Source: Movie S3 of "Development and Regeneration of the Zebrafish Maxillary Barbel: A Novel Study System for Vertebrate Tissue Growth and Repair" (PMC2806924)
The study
The authors describe the anatomy and development of the maxillary barbel, a thin, transparent, whisker-like sense organ at the corner of the upper jaw of zebrafish, and examine how it responds to amputation.

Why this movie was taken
It is part of the basic description of the normal, uncut adult barbel. Fixed barbels show a central rod of connective tissue, blood vessels on the ventral side and another vessel on the dorsal side, near a row of dark melanophores. The fish is a living, anaesthetised adult Tg(fli1a:EGFP) transgenic, in which endothelial cells (the lining of blood and lymph vessels) express EGFP. The barbel was laid on a glass slide under a drop of water and filmed under UV illumination on a compound microscope. The fluorescence looks blue-cyan in this file. Single view of the shaft, base (proximal end) to the left. Clips were recorded for 10-30 s; frame interval and scale are not given. A companion clip shows the shaft for blood flow.

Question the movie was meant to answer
Where in the shaft of a living adult barbel is the endothelial marker seen?

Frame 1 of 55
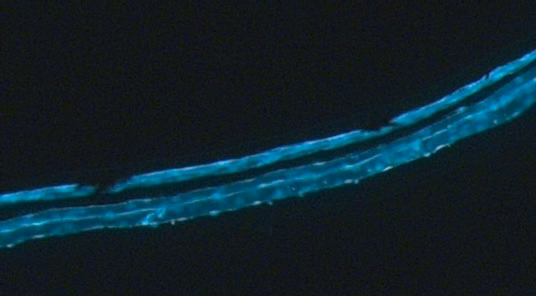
The adult maxillary barbel is a sensory whisker whose living tissues need a blood supply along the whole shaft, and this movie asks where the vessels that could provide it run. Skin surrounds a central rod of connective tissue. In Tg(fli1a:EGFP) fish, the endothelial cells lining blood and lymph vessels make EGFP, so the reporter marks vessel walls rather than blood, and does not by itself separate artery, vein and lymphatic.

The endothelium is already organised into continuous lengthwise tubes on two sides of the shaft. The wider ventral set shows two outer edges and a bright line between them, best read as two channels side by side with adjoining walls; walls shine most where the thin endothelial sheet is seen edge-on. A small bright knot near the base may be a branch or cross-connection. The unlabelled strip between the two sets fits the central rod, which appears to lack large vessels.

The narrower band is probably the dorsal vessel. Its two dark interruptions and a small notch near the distal end are best read as melanophores masking the signal: the companion clip of the shaft shows dark pigment cells at the same three places along this edge, and a thin strip of EGFP still passes beside the more distal large gap. One frame cannot show whether blood is moving.

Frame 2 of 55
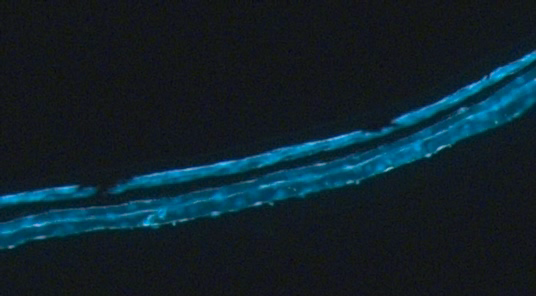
The vessel walls did not visibly change: both ventral channels keep their width, and the shaft moves only very slightly as a whole. The larger soft patches within the ventral channels hold the same positions relative to the walls, so they are probably thicker parts of endothelial cells, perhaps around their nuclei, seen face-on in the near or far wall.

Some fainter, smaller spots in the outer ventral channel do not stay. Bright points from the first frame, in mid-shaft and farther toward the tip, have left their places, and weaker points now lie about two to three channel widths closer to the base. That is far more than the walls moved. Fluorescent cells carried toward the base would look like this, but one step between faint points is not a track and noise could mimic it.

The bright knot near the base persists, which fits a structural feature of the vessel wall such as a branch or junction. The dark interruptions in the presumed dorsal vessel stay put with the same outlines, as overlying melanophores would.

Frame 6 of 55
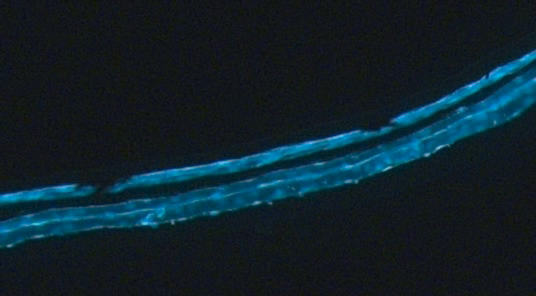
The outer ventral channel is carrying faint fluorescent points toward the base, so something is moving inside it. One point shifts from the distal side of mid-shaft to halfway toward the knot in ordered steps of about two channel widths per frame, and a second travels the same way somewhat faster, while the endothelial walls, the larger soft patches and the knot stay where they are. These are probably blood cells carrying some EGFP or autofluorescence; flow toward the body fits a vein.

In the inner ventral channel, still fainter points seem to shift the opposite way, toward the tip, in longer steps. An artery beside a vein would do this, but these points are close to the noise and need more frames.

The shaft drifts very slightly near its base, but the dorsal band and both ventral channels move together and keep their width, so no vessel constricts or dilates. The presumed dorsal vessel shows no travelling points. Its dark interruptions keep their outlines, while the ventral channels run on unbroken beside them, which fits pigment lying over the dorsal side only.

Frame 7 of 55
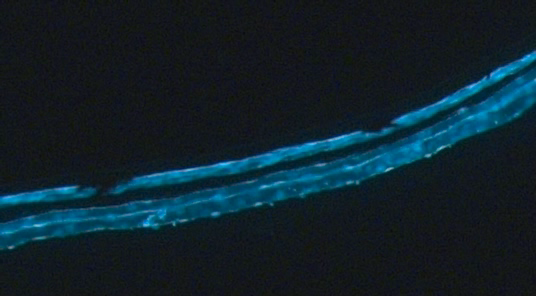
The outer ventral channel carries its small fluorescent points another step toward the base. The best-followed one moves nearly two channel widths closer to the knot, far more than the shaft itself shifts, so the flow toward the body continues.

The endothelial tubes did not visibly remodel or change calibre. The presumed dorsal vessel, both ventral channels and the unlabelled strip between them move together slightly with their spacing kept. This fits the connective-tissue rod and vessels being carried as one unit, probably by slight movement of the fish or the water drop.

The ventral endothelium also has a few short, bright spurs on its outer wall, and these travel with the wall and keep their spacing, unlike the points in the stream. They may be the starts of fine side branches that leave the focal plane, or small labelled cells against the vessel; without a visible lumen or connection they cannot be called sprouts, and none lengthened here.

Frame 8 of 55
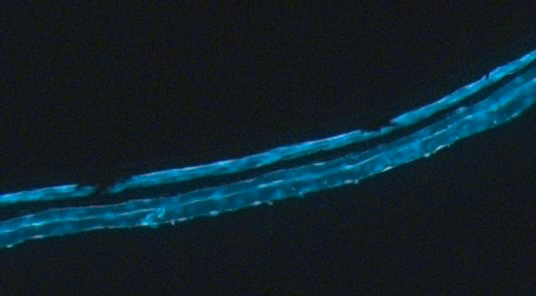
The outer ventral channel goes on carrying faint points toward the base. The best-followed one moves another one to two channel widths and now lies at the knot, where it is hard to separate from the bright fold; a second, farther toward the tip, makes a similar step. The walls ride back with a very small reversal of the shaft's drift, and both ventral channels keep their calibre.

The patches and outer-wall spurs keep their order and spacing. The wall of the outer ventral channel carries short, lens-shaped bright swellings joined by much thinner stretches. This is how flat endothelial cells should look edge-on, thick around the nucleus and thin elsewhere, and it fits the soft patches being similar cell bodies seen face-on, though no nuclear marker confirms it.

The knot near the base reaches from the outer wall toward the shared wall between the ventral channels, as a small folded structure. It is probably endothelium at a branch, a cross-connection or possibly a valve-like fold; its fixed shape here shows no opening or closing that would favour a working valve.

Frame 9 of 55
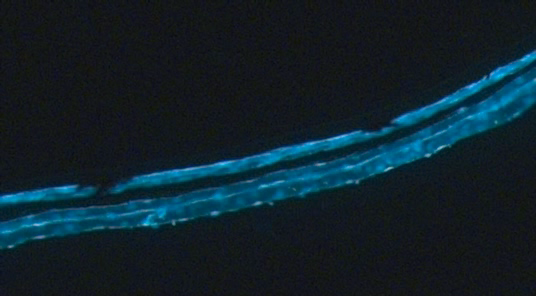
The vessel walls did not visibly change. The dorsal band and both ventral channels move together by a tiny amount, and the patches and outer-wall swellings keep their spacing, so the barbel is still drifting passively with no sign of constriction or dilation. A faint point in the distal part of the outer ventral channel takes another step toward the base of one to two channel widths, so the stream there continues.

The shared wall between the ventral channels is a sharp line through mid-shaft but gives way distally to a broader, softer band of EGFP. The endothelium is still continuous there, so the two channels probably rotate or partly overlap as the shaft curves, turning their common wall away from edge-on; slight defocus could look similar. This does not show that the channels merge.

The small dark notch near the distal end of the presumed dorsal vessel keeps its shape and cuts only partly across the band, which fits a small melanophore or pigmented process over a continuous vessel, though a fold in the wall is possible.

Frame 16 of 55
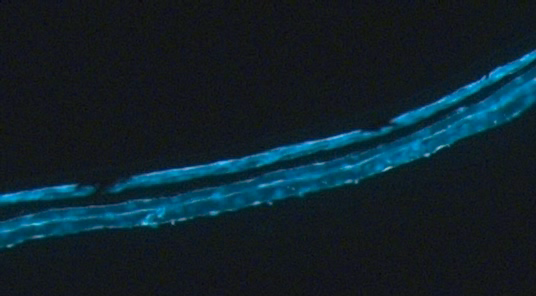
The two ventral channels carry cells in opposite directions. In the outer channel, a fluorescent point travels from the distal third of the shaft past mid-shaft and on to the knot, baseward in every frame, by about two to four channel widths per step. In the inner channel, a soft bright patch appears near the base together with a fainter one, and similar patches then lie successively farther toward the tip, several channel widths or more between frames. The inner steps are roughly two to three times as long, so its stream is probably faster.

Opposed flow is what an artery and vein lying side by side should show: the inner channel, next to the rod, supplying the tip, and the outer one draining it. Caudal-fin rays likewise pair an artery with flanking veins (PMC12924073). The inner points are few and the identity of the moving cells is unknown; most blood would be unlabelled.

The vessel walls keep their calibre, and the knot, outer-wall swellings and spurs hold their places. The interruptions in the presumed dorsal vessel keep their outlines, so the pigment there shows no redistribution.

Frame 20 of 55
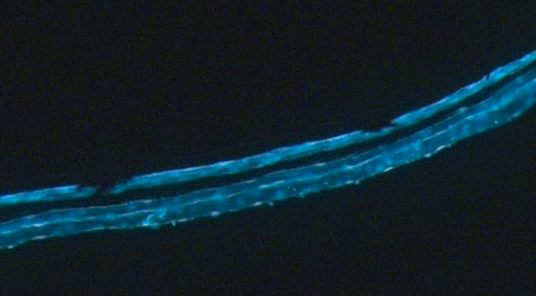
The outer ventral channel continues to carry fluorescent points toward the base: one crosses from the distal third to the basal side of mid-shaft in ordered steps of about three to four channel widths, so the drainage persists. The inner ventral channel shows no clear run of points over these frames. That need not mean its flow stopped, because only an occasional cell there is bright enough to see; its remaining soft patches hold their places along the wall and are probably endothelium.

The vessel walls did not visibly change: the dorsal band and both ventral channels keep their calibre while the shaft drifts minutely, and the knot keeps its folded shape without opening or closing.

The presumed dorsal vessel is cut obliquely at its proximal interruption, with a notched end on the base side and a tapered end on the tip side, and a dark slit between them with no clear EGFP. The companion clip shows a branched dark melanophore at this place, so pigment lying across a continuous vessel would probably produce the outline, though a real narrowing beneath it cannot be excluded.

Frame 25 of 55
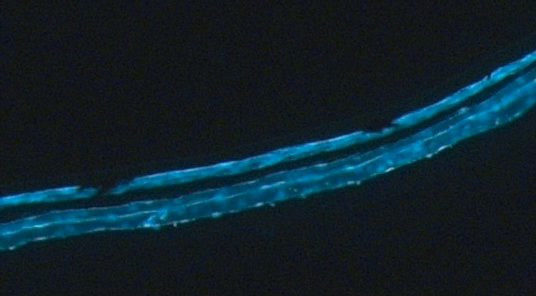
The outer ventral channel is still draining toward the base. Several fluorescent points pass along it during this interval, among them one that moves from the distal shaft to mid-shaft in ordered steps of about two to three channel widths, while the endothelial walls stay put. In the inner channel a point near the base shifts tipward over one step, which fits the supply seen earlier but is too short a run to count alone.

The dorsal band and both ventral channels sink together by a very small amount, mostly near the base, while their calibre and the knot's folded shape stay the same, so no vessel contraction is evident.

The endothelium looks different on the two sides of the shaft. The presumed dorsal vessel is bright across its width with fine lengthwise streaks, whereas the ventral channels have dimmer faces with rounded patches between sharp walls. The dorsal vessel also shows no travelling points, and the companion clip shows no blood streaming there. A vessel with endothelium but no evident blood flow is probably a lymphatic, as the authors suggest for the narrow dorsal vessel near the tip; the reporter alone cannot prove it.

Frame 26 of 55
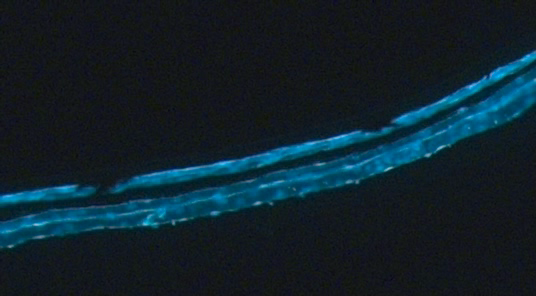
The outer ventral channel moves its fluorescent points another two to three channel widths toward the base in this single step, while its walls shift far less, so the drainage continues.

The vessels keep their calibre and the shaft reverses its drift again. The base, which sank in the previous step, lifts slightly toward the side of the presumed dorsal vessel, while the distal part mainly slides a little toward the base. The dorsal band, both ventral channels, their shared wall and the knot move together and keep their spacing, so the connective-tissue rod is carrying the vessels passively.

Such reversals have recurred every few frames since the start, so the rocking looks rhythmic. Stronger side-to-side movement at the base would fit motion coming from the fish, because the barbel is attached at the upper jaw; weak gill ventilation or heartbeat under anaesthesia is a possible source, but without a frame interval its rate is unknown and a shift of the water or slide could contribute.

The dark slit in the presumed dorsal vessel moves with its two ends and keeps its outline, so whatever masks the endothelium there is part of the barbel tissue, as a melanophore would be.

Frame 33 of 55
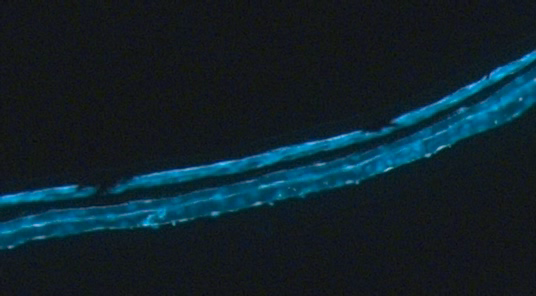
The outer ventral channel carries several fluorescent points toward the base in this interval. One runs from the distal third of the shaft past mid-shaft and the knot almost to the base in ordered steps of about two to five channel widths; another follows from the distal shaft and has reached mid-shaft. Cells moving with the stream explain this, since the walls, spurs and knot hold their places with almost no drift.

A brighter, compact point has just appeared in the same channel near the distal end, where it is plain by eye. The endothelium around it stays the same, including a small bright point close to the outer wall, so a change of focus or overall brightness is a poor explanation. It is probably another, better-labelled or better-focused cell entering view, and a cell in the stream should move on toward the base next, whereas a wall-bound one should stay.

The dorsal band and both ventral channels keep their calibre, and the presumed dorsal vessel shows no travelling point.

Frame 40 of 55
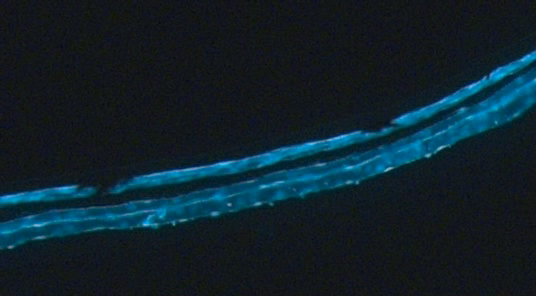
The outer ventral channel carries one bright fluorescent cell along most of the imaged shaft. The compact point that lay near the distal end has left its place, and a point of similar brightness appears at successively more basal positions in every frame, in steps of about two to four channel widths, reaching a stretch just tipward of the knot. Walls and outer-wall spurs stay put. The unbroken, ordered track makes noise or a wall glint untenable, and it runs the same way as the fainter points before it. A second, fainter point overtakes nothing but travels the same way nearer the base and leaves.

The step length varies, shortest through mid-shaft, as it would if flow pulses or if the cell moves nearer a wall; the movie does not separate these.

The inner ventral channel moves a softer patch the other way, from near the base to well past mid-shaft over the last few frames, in steps of more than ten of its own widths. Outward flow inside and returning flow outside fit an artery beside a vein. The cells may be blood or immune cells with EGFP or autofluorescence. The presumed dorsal vessel shows no such track, and no vessel visibly changes calibre.

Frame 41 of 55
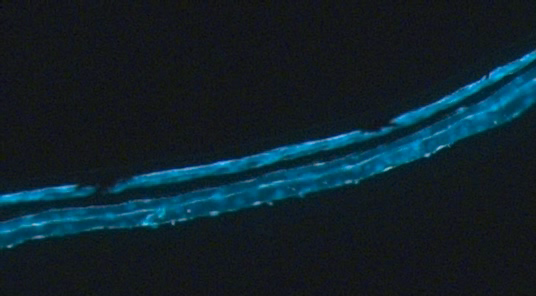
The outer ventral channel is still carrying the small fluorescent cell toward the base. The compact point that lay tipward of the knot has left that place, and a similar point now sits about two and a half channel widths closer to the knot, still between the shared and outer walls. The endothelium around it stays put, including the bright swelling on the outer wall that the point has passed, so drift or a change of focus cannot explain the step.

At the same time the soft patch in the inner ventral channel has gone from the distal half and a fainter one lies near the distal edge of view, about ten of that channel's widths farther toward the tip. The two neighbouring channels therefore still run in opposite directions, as an artery and a vein would.

The cell in the outer channel lies well inside its outline rather than along a side wall, which suits a cell suspended in fluid, but its depth is unknown and it could be near the front or back wall. It has not yet reached the knot. No vessel visibly changes calibre.

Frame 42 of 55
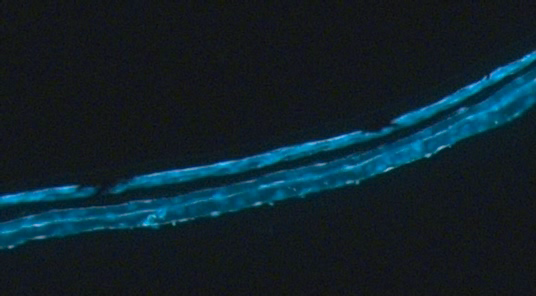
The outer ventral channel has carried the small fluorescent cell onto the knot. Its compact point has left the clear stretch just tipward, and the basal part of the fold is now brighter and more curled at the place where one more step, a little over two channel widths, would bring it. The cell's signal laid over the endothelium explains the change in outline more simply than a fold that flexed, and the neighbouring swellings and spurs hold their places.

A fainter separate point now lies about two channel widths basal to the knot. It is too far along to be the same cell, and probably belongs to a dimmer, faster cell that was following the same route, so passage beyond the knot already looks possible.

One changed outline cannot by itself exclude a leaflet moving as fluid pushes past, but nothing here requires a valve. The ventral channels and presumed dorsal vessel keep their calibre.

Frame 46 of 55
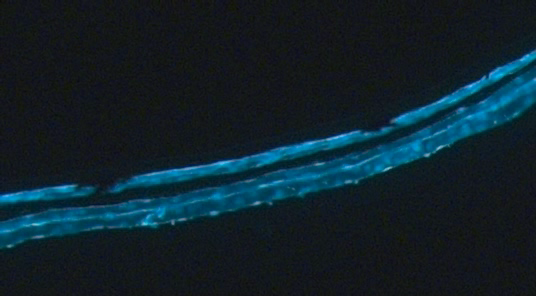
The outer ventral channel carries the small fluorescent cell past the knot and on to the base, so the passage there is open. The compact point reappears on the basal side of the knot, still between the shared and outer walls, and moves baseward in nearly equal steps of about three channel widths until it leaves the imaged stretch, while the endothelium beside it stays put. It neither stalls nor visibly slows at the fold. The fold itself returns to its earlier outline, so its brighter curl was the cell passing over it, not a leaflet flexing.

The fainter point that was just basal to the knot also moves on toward the base and is gone, which fits a separate cell ahead of this one.

In the inner ventral channel, new soft patches near the base shift toward the tip at the end of the interval, so supply outward continues beside the return. With the companion clip showing dense blood cells moving in both ventral channels, a vein for the outer one is now much more likely than a lymphatic. No vessel changes calibre.

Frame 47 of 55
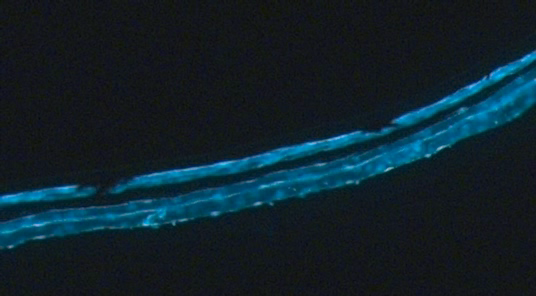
The inner ventral channel is carrying cells toward the tip. Two faint soft points each move several channel widths outward in this one step, about seven and nine or ten of the inner channel's widths, continuing steps in the same direction from the frame before. In the outer ventral channel, small bright points at the distal end of view may be the next cell entering on its way toward the base, but one appearance does not yet make a track.

The vessel walls did not visibly change. The dorsal band, both ventral channels, the knot and the outer-wall spurs shift together very slightly toward the tip, with calibre kept, so this is passive movement of the barbel.

Two tiny bright points lie close together inside the outer ventral channel at mid-shaft, and they move no further than the walls beside them. The travelling cells make clear steps between neighbouring frames, so these points are probably bright spots on the near or far endothelial wall, or cells stuck to it, rather than cells carried in the stream.

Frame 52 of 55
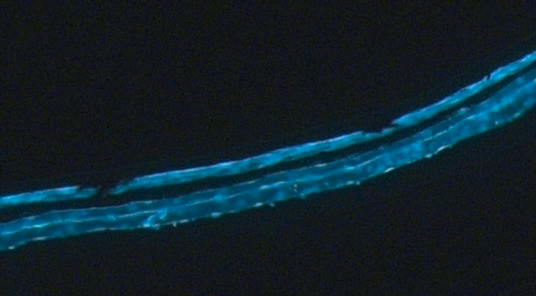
Both ventral channels carry cells in this interval, in opposite directions. In the outer channel a second bright point comes from the distal end and moves baseward in every frame, by about two to three and a half channel widths, until it lies at mid-shaft. In the inner channel soft points run the other way, from the basal half to near the distal edge, in steps of roughly five to twelve of its widths. The outer vessel therefore goes on returning blood while the inner one supplies the tip.

At mid-shaft the moving cell has just come level with the close pair of bright points, which have stayed beside the same outer-wall spurs throughout. The pair is probably endothelium in the near or far wall, or cells stuck to it; the extra brightness beside it now is the passing cell, not a change in the pair.

The knot keeps its folded shape, with no valve-like opening. All vessels keep their calibre, and the slit in the presumed dorsal vessel keeps its outline, still consistent with a stationary melanophore. The dorsal vessel shows no travelling point.

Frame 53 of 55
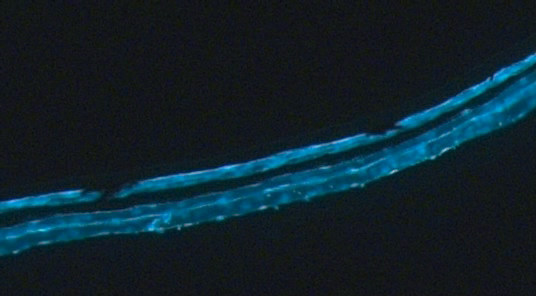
The outer ventral channel carries its second bright cell past the pair of fixed points at mid-shaft. The compact point now lies just beneath the shared wall, about two channel widths closer to the base, continuing the run of baseward steps from the frames before. The fixed pair remains beside the same spurs. The shaft's own shift is toward the tip, so it cannot account for a more basal position.

The whole barbel also makes its largest passive shift so far. Near the base, the presumed dorsal vessel, both ventral channels, the knot and the dark slit move together toward the tip and the ventral side, by about a third of a ventral channel's width; distally the sideways part is much smaller, while the lengthwise part mostly persists. The vessels keep their calibre and spacing, so this is not constriction or dilation. A stronger sideways swing at the attached end again fits a slight movement of the fish, though slipping on the slide remains possible.

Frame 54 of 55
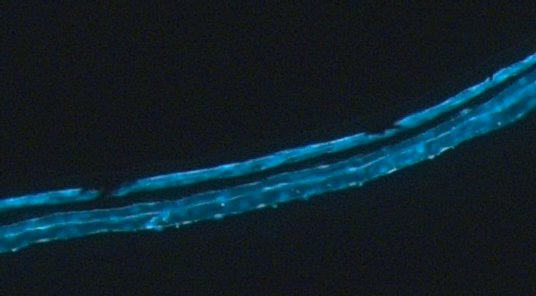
The outer ventral channel carries its second bright cell farther toward the base. The compact point has left its place, and a similar point now lies nearly three channel widths closer to the knot, again just beneath the shared wall. The outer-wall spurs and swellings barely move, so drift is far too small to explain this step. As one more position in a run followed from the distal shaft, it leaves a brightened patch of wall endothelium untenable.

The direction and step length match the first tracked cell, so flow toward the body persisted after that cell left, as expected of a vein. Fainter points farther toward the tip step the same way, so this cell is not alone in the stream. It has not reached the knot.

Near the base, the whole shaft reverses part of its last shift, with both ventral channels and the presumed dorsal vessel keeping their calibre. This back-and-forth fits slight fish movement, but also settling on the slide.

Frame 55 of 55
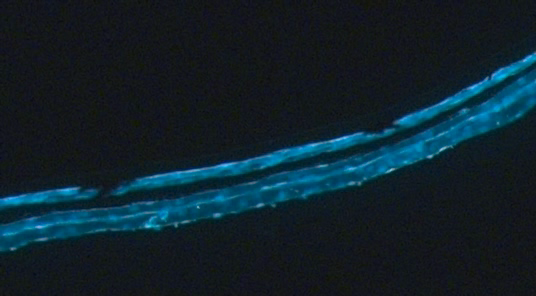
The outer ventral channel carries the second bright cell another step toward the base. Its compact point has left its last position and a similar point lies about one and a half channel widths closer to the knot, still nearer the shared wall than the outer one. This step is about half the last, so the cell slowed, as it would between pulses of flow or close to a wall. Fainter points behind it step the same way. The whole shaft also drifts very slightly toward the base, but the outer-wall swellings move only a small fraction of that distance. The cell has not reached the knot when the movie ends.

Cells have travelled toward the body in this channel since the first frames, and toward the tip in the inner channel whenever points there could be followed. Sustained opposite flow supports a vein beside an artery.

Endothelial EGFP therefore marks two adjoining ventral channels and a presumed dorsal vessel, with no large labelled vessel in the strip between. No calibre change is visible. The dorsal vessel has shown no travelling cell, which fits a lymphatic but does not prove that fluid inside it is still.

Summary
The maxillary barbel is supplied by vessels running along its shaft. EGFP in their endothelium shows two adjoining ventral channels and a narrower band, presumed dorsal, separated by an unlabelled strip that fits the connective-tissue rod. This layout holds from frame 1 to frame 55. The barbel rocks passively by a very small amount every few frames, with a larger shift at frames 53-55, but no vessel visibly changes calibre.

The two ventral channels carry fluorescent points, probably cells, in opposite directions. In the outer channel faint points step toward the base from the first frames, and two bright ones can be followed closely: one from the distal end at frame 33, over the knot at frame 42 and out of view after frame 45; another from about frame 47 to frame 55. They move roughly two to four channel widths per frame. In the inner channel, softer and fewer points run toward the tip (clearest in frames 10-13, 38-41 and 45-51), about two to three times faster. This fits an artery next to the rod and a vein outside it. The presumed dorsal vessel shows no travelling point.

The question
The movie answers the question clearly for the large vessels and partly overall. The marker lies in lengthwise tubes on two opposite sides of the shaft: a wide ventral pair sharing a wall, and a single band, apparently dorsal, interrupted by dark gaps. Frames 1, 9 and 55 show this equally well. The strip between them has no large labelled vessel. The companion clip of the same shaft shows melanophores at the places of the gaps, which supports both pigment masking and calling that side dorsal. One view cannot show depth, fine capillaries or cross-links reliably. The reporter alone does not separate artery, vein and lymphatic; the direction of the moving points does that for the ventral pair. Without an unlabelled sibling, some autofluorescence cannot be excluded.

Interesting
First, the ventral pair behaves as an artery and vein lying side by side, with counter-running cells throughout the movie. I am confident of the return flow in the outer channel and fairly confident of the faster outward flow in the inner one, but not of the cell type, which could be EGFP-positive or autofluorescent blood or immune cells. Caudal-fin rays have a similar pairing of an artery with flanking veins (PMC12924073). Crossing with a red blood-cell reporter and filming faster would test this.

Second, a folded knot of endothelium sits at the ventral channels near the base (frames 1-55). It could be a branch, a connection between channels or a valve-like fold. The first bright cell passed it without slowing, and the fold's only apparent flexing (frame 42) was that cell lying over it, so valve function has little support. Confocal stacks and injected dye would show its connections.

Third, the presumed dorsal vessel is brighter and more streaked than the ventral channels, and no cell travels in it although equally faint points would have been visible there. The companion clip also shows no blood streaming on that side, and the authors call the narrow dorsal vessel near the tip a putative lymphatic. That is the best reading here, with moderate confidence; a lymphatic reporter and dye placed in the tissue would test it.

